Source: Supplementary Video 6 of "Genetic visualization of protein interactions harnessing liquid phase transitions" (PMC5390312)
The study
The authors fuse one protein of a pair to the PB1 domain of p62, which self-associates into chains, and the other to Azami-Green (AG), a tetrameric green fluorescent protein. The tags are designed so that binding between the two partners cross-links them and gathers the green signal into bright puncta; without binding the green should be spread out. The authors test this readout on several protein pairs and drugs.

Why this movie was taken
It is part of a test of the method for drug screening. HEK293 cells stably co-express SmacNT-PB1 (N-terminal region of Smac) and XIAP-AG (BIR3 domain of XIAP). Green is AG fluorescence, the only channel shown. AT-406 (25 µM), a compound known as an XIAP inhibitor, is added at 00:00. Single panel showing a field of many cells; the printed clock is min:sec and runs from -05:00 to 25:00; stated imaging interval about 30 s. No scale bar is visible in the frames.

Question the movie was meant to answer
Does the distribution of green fluorescence in the cells change after AT-406 is added, and if so how, how soon, and in how many of the cells?

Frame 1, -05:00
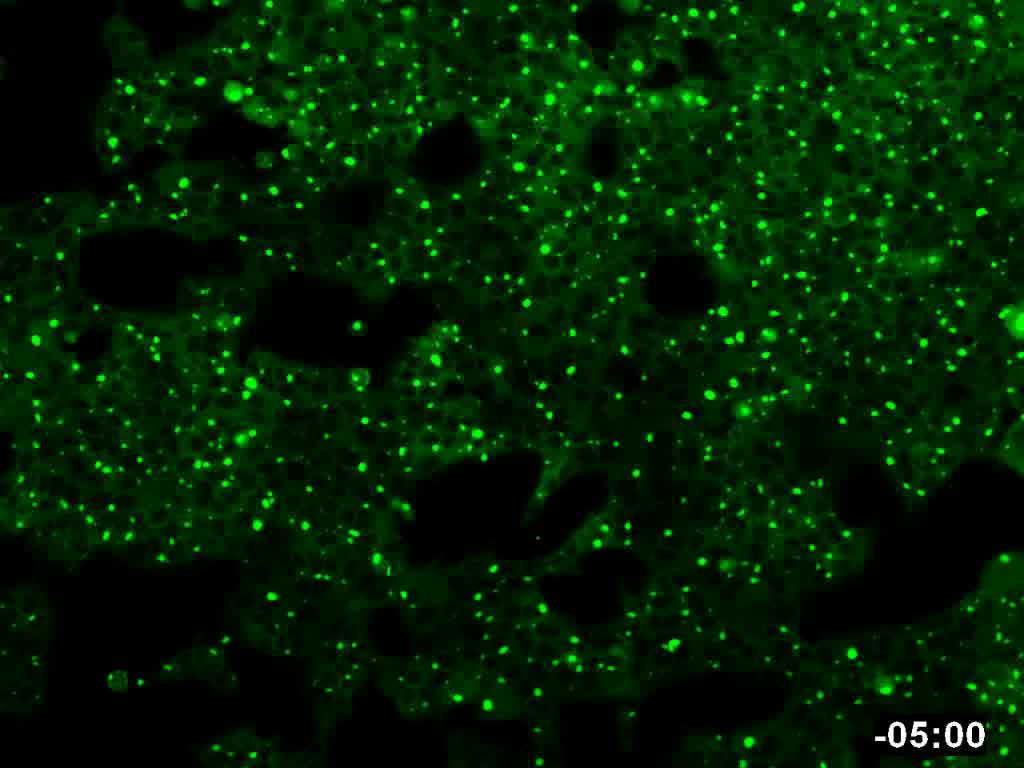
These HEK293 cells carry a reversible, cross-linked protein assembly built from two fusions. SmacNT-PB1 strings into chains through its PB1 domains, while XIAP-AG forms tetramers, so each complex displays several BIR3 domains. In normal apoptosis signalling, Smac released from mitochondria docks its N-terminus into a groove on BIR3 and relieves XIAP's block on caspase-9. Here that same contact acts as the glue: many weak-to-moderate bonds between chains and tetramers condense both proteins into puncta. AT-406 is known from other work as a Smac mimetic that occupies the BIR3 groove, so the experiment asks whether it can outcompete SmacNT and dissolve the puncta in living cells.

Five minutes before the drug, the Smac–XIAP interaction appears engaged across the population. Nearly every patch of the crowded cell layer holds compact, bright AG puncta, often about one or a few per cell, over a dim haze of unassembled or finely dispersed XIAP-AG. The haze outlines darker round centres, probably nuclei that exclude the large tetramers; the broad black areas are probably cell-free gaps. Punctum size and brightness vary, probably with expression level. One frame cannot show how dynamic the puncta are, nor exclude some binding-independent aggregates; their response to AT-406 will test that.

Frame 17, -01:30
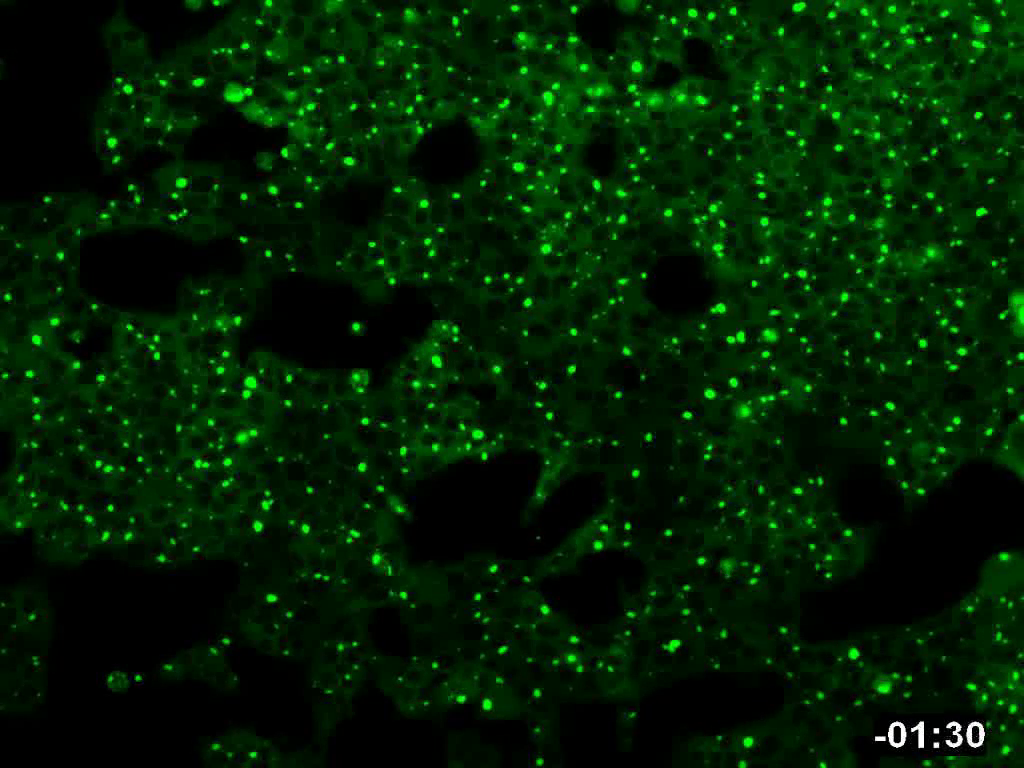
The Smac–XIAP assemblies hold steady before the drug: over these three and a half minutes most individual AG puncta can be followed in place, with no clear change in their number, their brightness or the dim haze between them. A few puncta shift by about their own width, probably carried by small movements of the cells or cytoplasm.

So the puncta are long-lived on a scale of minutes, and repeated illumination is neither visibly bleaching nor dispersing them. That stability does not mean the molecules inside are locked. SmacNT and BIR3 may be unbinding and rebinding constantly, with the many neighbouring bonds keeping each punctum whole; steady total fluorescence cannot reveal such exchange. If it does occur, AT-406 could capture BIR3 grooves as they open. This flat baseline means that widespread loss of puncta within minutes of addition would be hard to blame on spontaneous turnover.

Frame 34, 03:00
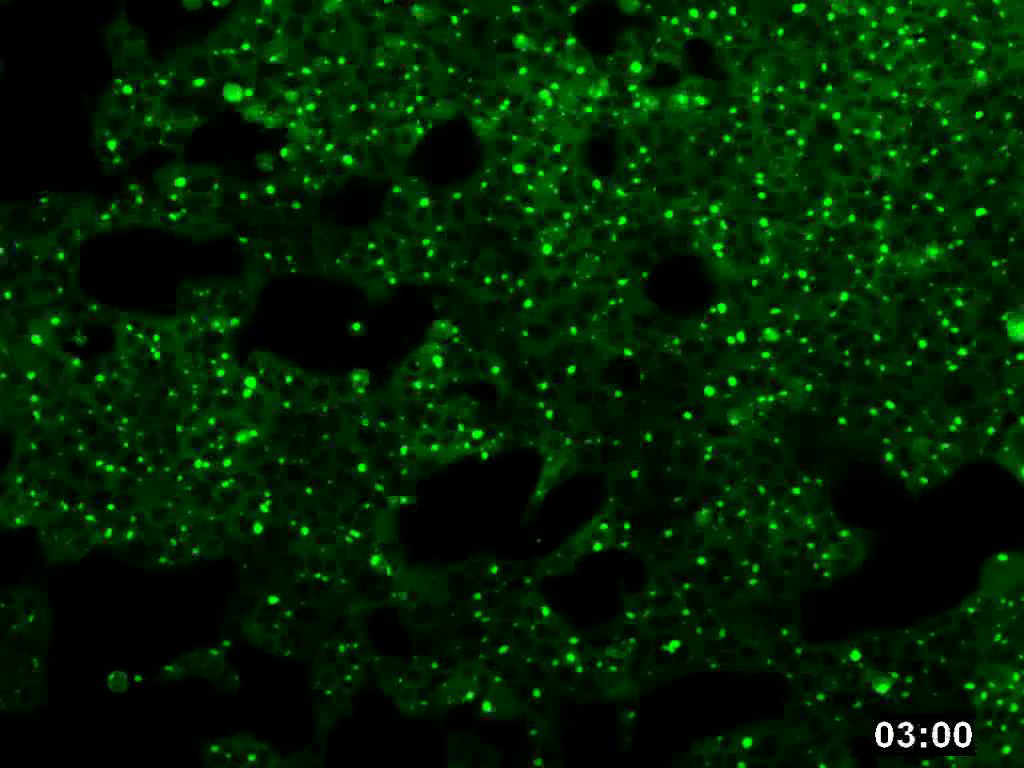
Three minutes after AT-406 addition, the Smac–XIAP network is still largely assembled, but it may be starting to loosen. Almost every AG punctum remains in its earlier place across the cell layer, yet the puncta are on average nearly a tenth dimmer than at 01:00, slightly beyond the few-percent wander seen before the drug. The cytoplasmic haze has hardly changed. Slight dimming would fit AT-406 occupying BIR3 grooves and freeing a little XIAP-AG, but without a clear rise in the haze a small focus change could mimic it.

One large, blurred body dims abruptly between 00:00 and 00:30 while its neighbours persist, and another blurred body appears a few cells away in the same step. Loosely attached cells disturbed during drug addition explain this pair of changes better than dissolution.

A lag would make sense: the compound must mix into the medium, enter the cells and then block enough BIR3 sites to break a multiply bonded network. Large puncta would probably tolerate many lost bonds before coming apart.

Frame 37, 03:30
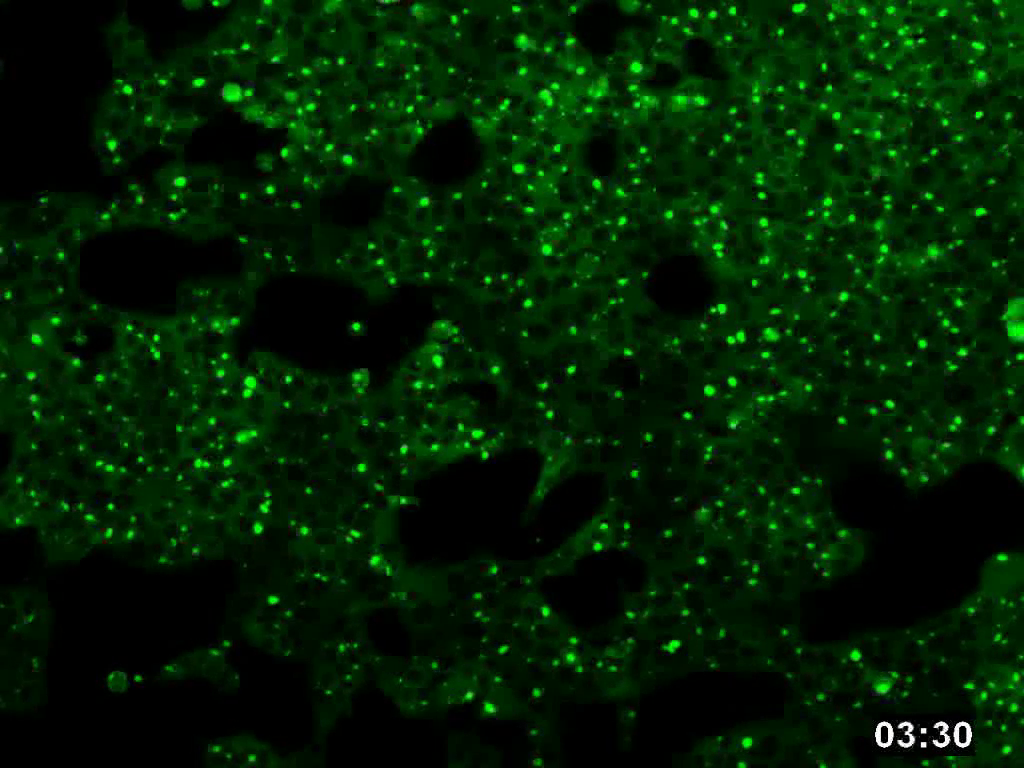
The Smac–XIAP network remains largely assembled over these 30 seconds. Nearly all AG puncta stay in place throughout the cell layer, but they dim a little further, to about 14% below their 01:00 brightness, while the haze around the dark centres is still nearly flat. It continues the trend suspected at 03:00 without proving it.

No sudden, all-at-once collapse is visible. That fits gradual competition: each punctum probably keeps enough SmacNT–BIR3 bonds to hold together while the compound enters and fills grooves. Slow drug entry alone would look the same at this stage. The movie's compression carries older detail forward for minutes, however, so the true loss could already be larger than it looks.

A very bright body at the edge of the field looks larger than at 03:00, but its visible size has gone up and down since before the drug. It is probably a rounded or loosely attached cell moving in and out of view, not new assembly.

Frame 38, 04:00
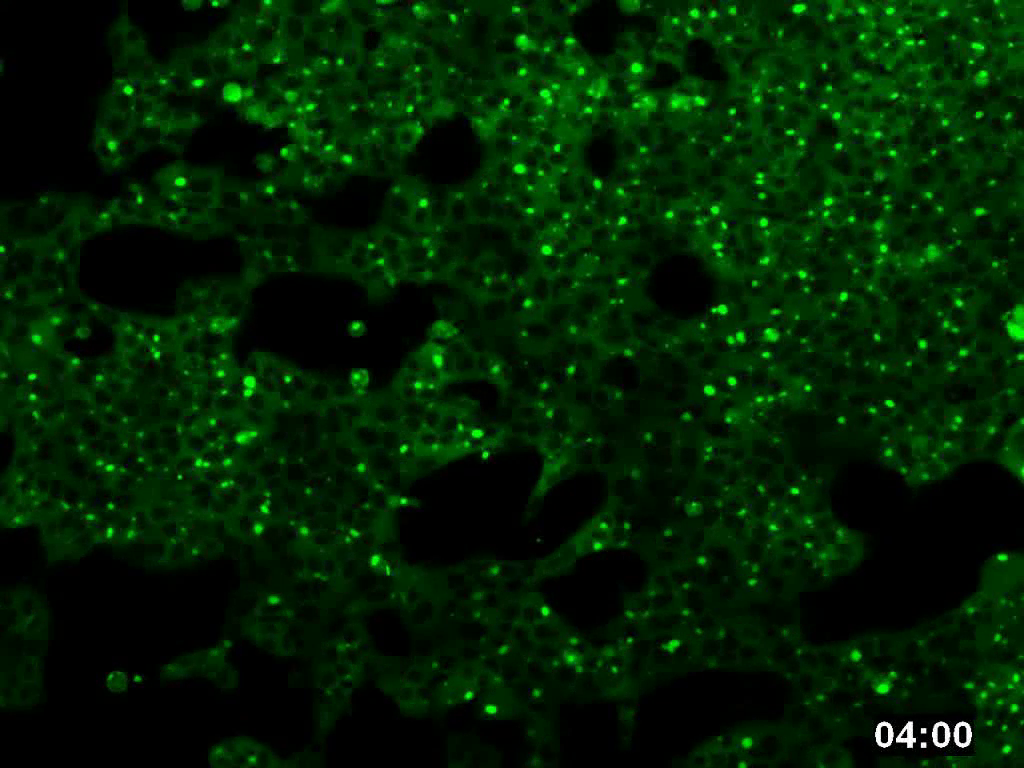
The Smac–XIAP network is now coming apart in many cells, which strengthens the weak trend suspected at 03:00. More than a third of the AG puncta have lost over half of their 01:00 brightness, while the cytoplasmic haze rises by about a tenth, so cell bodies now stand out as rings around dark, probably nuclear, centres. An isolated cell in a gap shows the same exchange: its compact punctum dims and now sits within a wider diffuse glow. Defocus explains this poorly, because the surviving large puncta stay compact and in place. The abruptness is not trustworthy: compression held older detail until this frame, so the loss may have built up at any time since 01:00.

The likely cause is AT-406 filling enough BIR3 grooves that small assemblies, with few bonds to spare, fall below the number needed to hold together. About half of the smallest third of puncta have faded this far, but only about a fifth of the largest third, as expected if large puncta have more bonds in reserve. Loss is also uneven across the layer: the dense, nearly gap-free upper right keeps nearly four-fifths of its puncta, the left part only about half. Small and medium puncta of the same size survive better in the dense part, so assembly size does not explain the difference; slower local drug arrival or expression level could.

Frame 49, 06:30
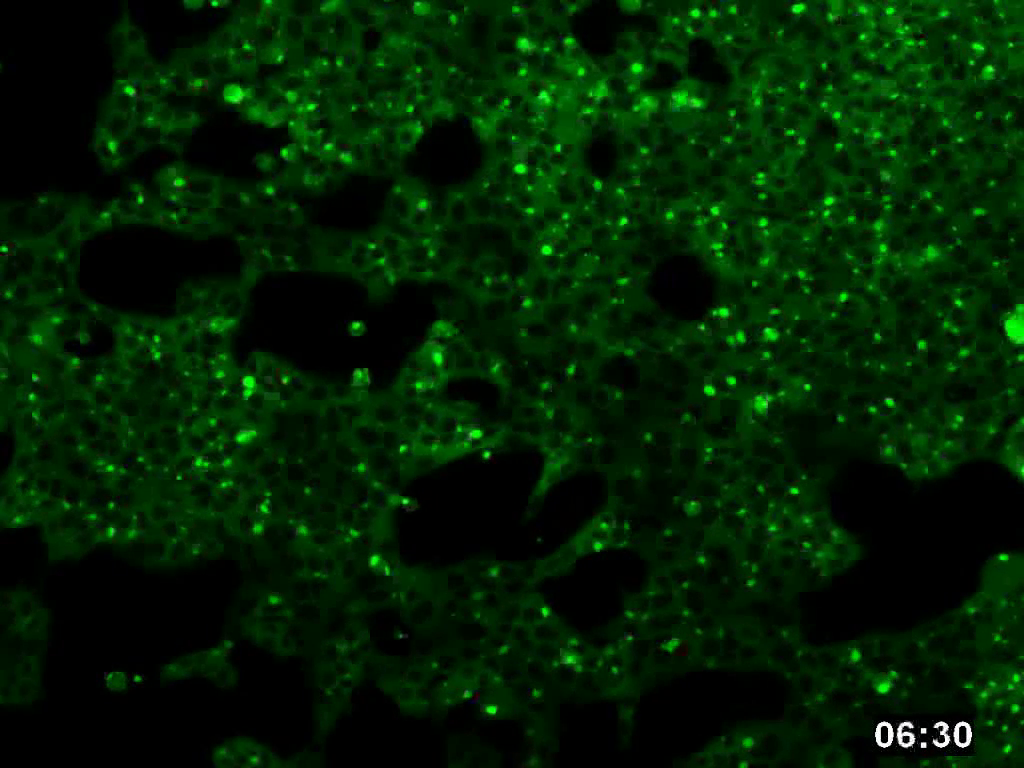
AT-406 continues to loosen the Smac–XIAP network. The loss looks gradual and partial over these two and a half minutes, although carried-over compression detail probably hides some of it. The share of AG puncta keeping more than half their 01:00 brightness falls from about 63% to 48%. The dense, nearly gap-free part of the layer, largely spared before, now fades as fast as the left part, while still holding more puncta. The cytoplasmic haze around the dark centres rises slightly.

Most larger puncta persist in place, and some dim without spreading or moving. This favours molecules leaving an assembly piecemeal over breakage into visible fragments, as expected if the drug captures BIR3 grooves as SmacNT bonds open and the remaining bonds hold the core together. Slow drug entry or uneven expression could also explain the survivors.

One cell-sized body in the right half brightens around 05:30, against the general trend, then shifts by about its own width. It lies where the blurred body dimmed at 00:30, so it is probably the same loose cell coming back into focus, not new binding.

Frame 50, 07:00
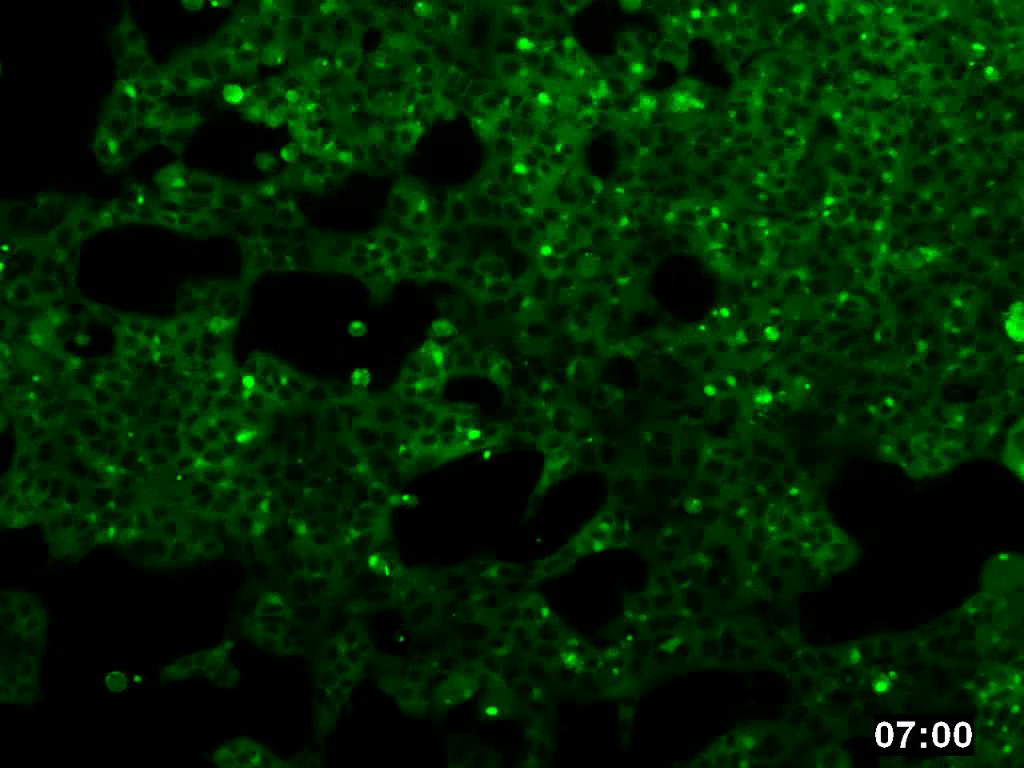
The Smac–XIAP network has now dissolved across nearly the whole cell layer, including the dense upper right that had been largely spared. Only about one in six AG puncta keeps more than half its 01:00 brightness, and cytoplasmic haze fills the cell bodies around their dark, probably nuclear, centres. The dense part has caught up: puncta of the same size now survive about equally there and elsewhere. Those cells were therefore delayed rather than resistant, as expected if AT-406 reached them later. Loss of puncta with rising haze, and no fall in total fluorescence, points to XIAP-AG being released, not destroyed or bleached. The cell-free gaps have widened a little since drug addition, but the layer stays attached, so cell loss cannot account for the vanished puncta.

The survivors are more often the larger, brighter puncta, some smaller or dimmer than before. This fits big assemblies losing molecules piecemeal, though some may be binding-independent aggregates or bright rounded cells.

The steps at 04:00 and 07:00 both coincide with compression refreshes, so the loss probably ran more smoothly between them.

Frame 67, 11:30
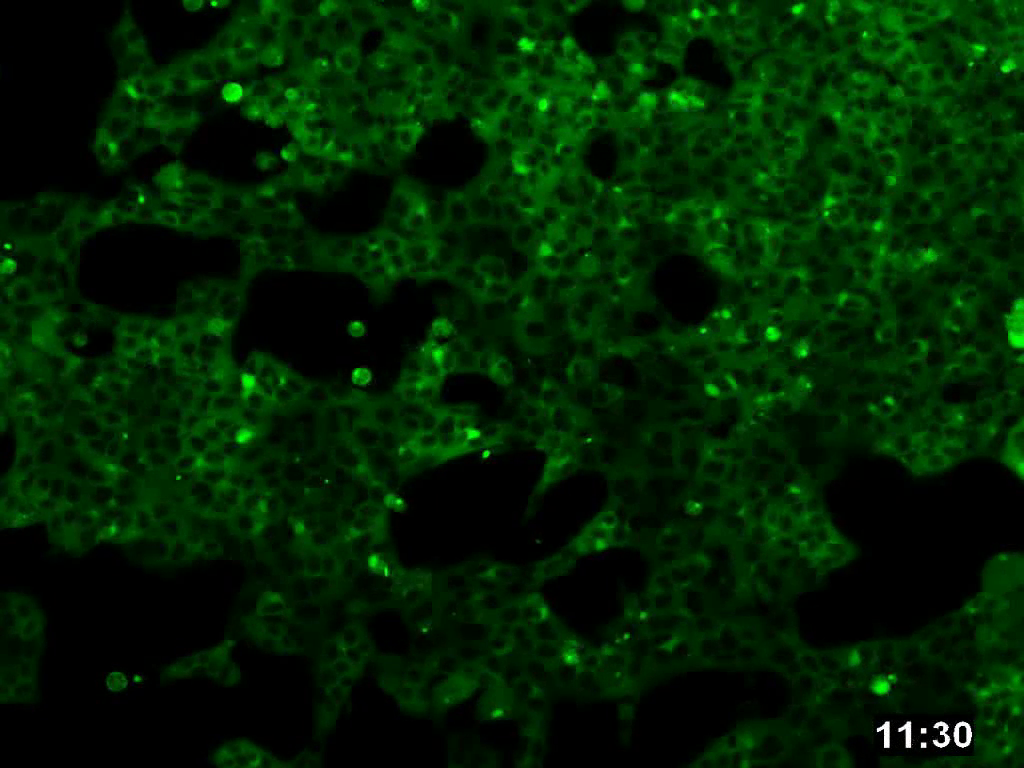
By 11:30 AT-406 has nearly finished dispersing the Smac–XIAP network, and the loss is slowing. Over these four and a half minutes the share of AG puncta keeping over half their 01:00 brightness falls only from about 17% to 11%, with no large step. Most cells now show XIAP-AG as diffuse cytoplasm around a dark, probably nuclear, centre. The haze changes little, as expected if most of the assembled protein had already been released and the last small puncta add little to it.

A slow tail fits competition nearing equilibrium, with larger assemblies still losing bonds. Many bright survivors look like whole rounded cells rather than compact puncta, so persistent brightness does not by itself mean persistent binding. The loose bright cell in the right half makes this plain: it frays in outline around 08:00, becomes compact again and has travelled about three cell widths across the layer by 11:30, which a dissolving punctum would not do.

The gaps keep widening slightly, but there is no widespread rounding or detachment, so dispersal is unlikely to be a by-product of cell death.

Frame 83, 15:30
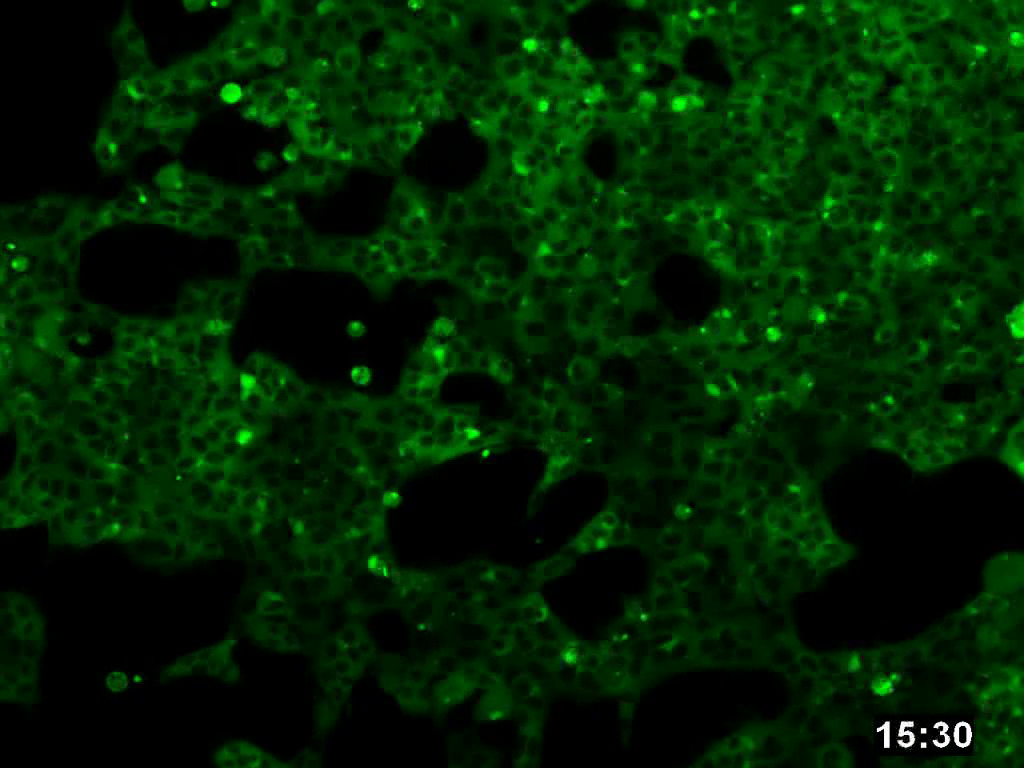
The Smac–XIAP system has settled close to its drug-bound end state. Over these four minutes most cells keep XIAP-AG diffuse in the cytoplasm around a dark, probably nuclear, centre, and the share of AG puncta surviving from before the response stays near one in nine. Puncta do not reform, so AT-406 probably still occupies enough BIR3 grooves to keep SmacNT from rebuilding the network. The haze holds or rises very slightly, which argues against substantial bleaching or loss of XIAP-AG.

The near-plateau supports the competition-near-equilibrium reading from 11:30. The few compact survivors could be very large assemblies still losing bonds slowly, or aggregates that never depended on Smac–BIR3 binding; this movie cannot separate them.

The clearest changes are cellular. The loose bright cell in the right half travels on by about two cell widths, and a bright cell at the left edge shifts slightly. The layer's margins also draw back: cell-free gaps, about 22% of the field before the drug, now cover about 26%. Cells seem to be contracting or pulling together, without widespread detachment.

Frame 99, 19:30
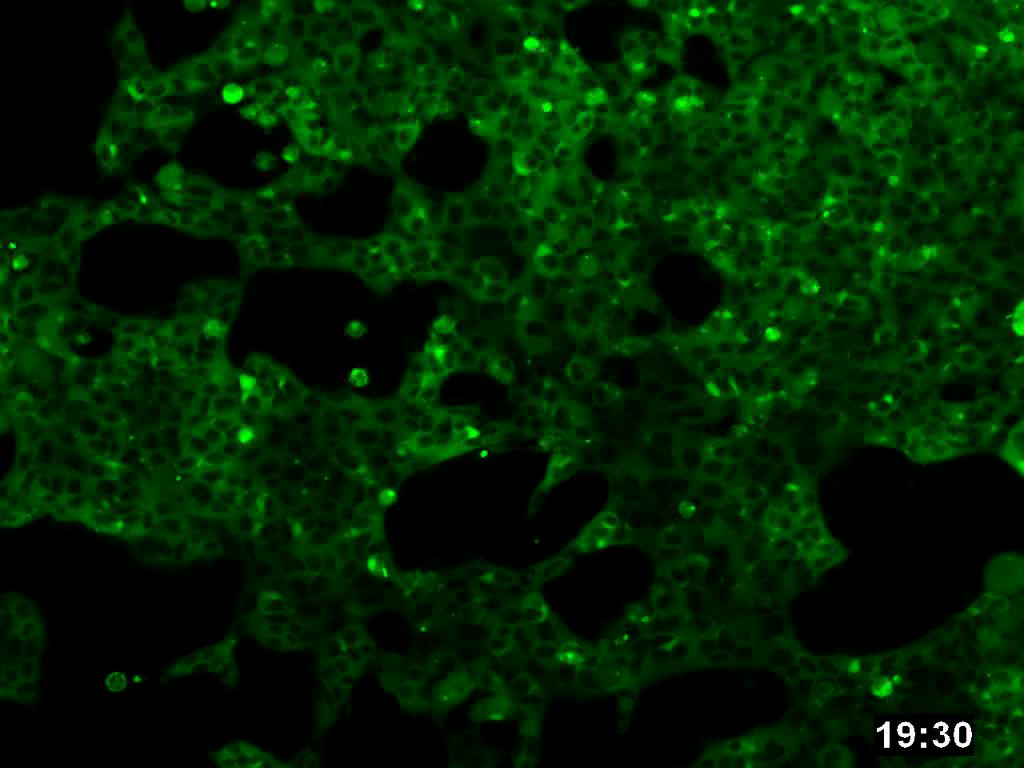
The Smac–XIAP system is holding at its drug-bound plateau. Over these four minutes most cells keep XIAP-AG diffuse in the cytoplasm around dark, probably nuclear, centres, with no clear further loss of puncta and no widespread re-formation. SmacNT-PB1 is probably still present, so the lack of recovery suggests that AT-406 still occupies most BIR3 grooves. A stable end state with some SmacNT–BIR3 pairs still exchanging would look the same.

The remaining compact AG signals help refine the earlier reading. A few tiny specks, including one within the left part of the layer and one at the rim of a central gap, persist almost unchanged and were already present before the drug. Small assemblies should have few bonds in reserve, so these are probably aggregates or debris that do not depend on Smac–BIR3 binding, rather than slow-dissolving networks.

The loose bright cell in the right half moves on by between one and two cell widths, and the cell-free gaps widen slightly again. The layer stays attached, with no sign of widespread cell death by this time.

